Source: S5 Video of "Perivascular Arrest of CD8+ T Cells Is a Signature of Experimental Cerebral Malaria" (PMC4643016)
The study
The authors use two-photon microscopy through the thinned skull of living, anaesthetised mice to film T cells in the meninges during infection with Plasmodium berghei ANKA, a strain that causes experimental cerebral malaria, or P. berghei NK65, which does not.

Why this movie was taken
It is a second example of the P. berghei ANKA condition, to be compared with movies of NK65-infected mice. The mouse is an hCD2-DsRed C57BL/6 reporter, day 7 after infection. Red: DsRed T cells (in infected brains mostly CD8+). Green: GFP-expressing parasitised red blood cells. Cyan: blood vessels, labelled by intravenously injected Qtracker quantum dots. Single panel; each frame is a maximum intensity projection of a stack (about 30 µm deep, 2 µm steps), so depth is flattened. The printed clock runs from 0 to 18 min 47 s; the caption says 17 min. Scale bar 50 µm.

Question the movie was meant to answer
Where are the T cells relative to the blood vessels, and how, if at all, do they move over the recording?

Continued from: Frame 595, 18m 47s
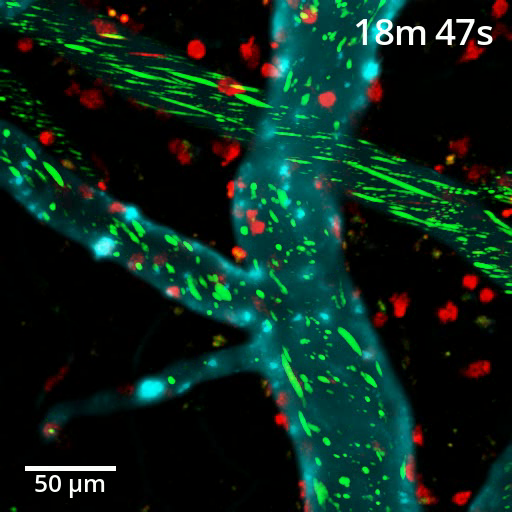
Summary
Activated T cells patrol the meninges between two limits: adhesion to vessel walls and actin-driven crawling. On day 7, DsRed T cells lay along the perfused wide vessel, probably a venule, and in nearby tissue, while parasitised red cells streamed past. By 01m 38s some crawled and others held. Beside the crossing vessel, three crawled in file by 03m 45s, then paused, reversed (06m 36s) and parted (08m 17s), resembling local search more than directed migration. A side-branch cell stayed from 06m 51s, crept, and disappeared by 10m 55s, probably detaching into flow. From about 13m 30s two T cells left the venule's far wall, met a compact, holding cell, and crawled on to the near wall; one continued onto the crossing vessel, roughly 70 µm in five minutes. The branch-angle cell, the compact upper-lumen cell and a round cell above the crossing vessel moved 5 µm or less. The far-side round pair crept about 15 µm together. Two parasitised red cells held for about five minutes, then left. Flow never visibly stopped.

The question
Partly answered. T cells are mainly at venule walls or in nearby tissue, clearest where they stand outside Qtracker-labelled lumens (00m 00s, 09m 14s, 18m 47s). Some hold almost throughout, some creep, and others crawl up to nearly 20 µm/min with pauses and reversals. Automated tracks give a median speed near 6 µm/min, and in about 63% of two-minute intervals net displacement was under 3 µm. Tracked identically, the companion ANKA movie was slower (4.4 µm/min) and two NK65 movies faster (about 9 µm/min, 45% under 3 µm). That supports more local T cell behaviour with ANKA, but four movies are too few to prove it. Projection hides which wall face overlying cells occupy, and no wall crossing is resolved. Other work places most parasite-specific CD8+ T cells on the luminal surface [PMC5131904], so this remains open.

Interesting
1. T cells crawl across the whole venule, perpendicular to flow (13m 32s to 18m 19s). Active movement is fairly certain; an outer-wall route is likely for the cell that continues past the edge, uncertain for others. Unprojected stacks and brief intravenous anti-CD8 labelling would separate the wall faces.

2. The static branch-angle cell carries GFP-channel signal throughout, unlike equally bright DsRed cells elsewhere. It could be an autofluorescent phagocyte, or a T cell held against one containing parasite material, so it is weak evidence of T cell arrest. Spectral imaging, GFP-negative parasites and phagocyte reporters would test this.

3. Both lasting red-cell stops lie beside Qtracker-laden bodies, probably phagocytes (00m 56s to 06m 07s; 01m 52s to 06m 36s). A DsRed cell overlaps the first for about nine minutes. Capture by phagocytes or endothelial adhesion could explain the stops; myeloid cells are known to take up parasitised red cells here [PMC5131904], and brain endothelium can cross-present parasite antigen [PMC4457820]. The stops are certain, their cause is not. Myeloid reporters and MHC class I blockade would help.

4. The far-side pair may share an antigen-presenting cell, be recent daughters, or sit in confining matrix. Cause unknown; CD11c and cell-cycle reporters would help.

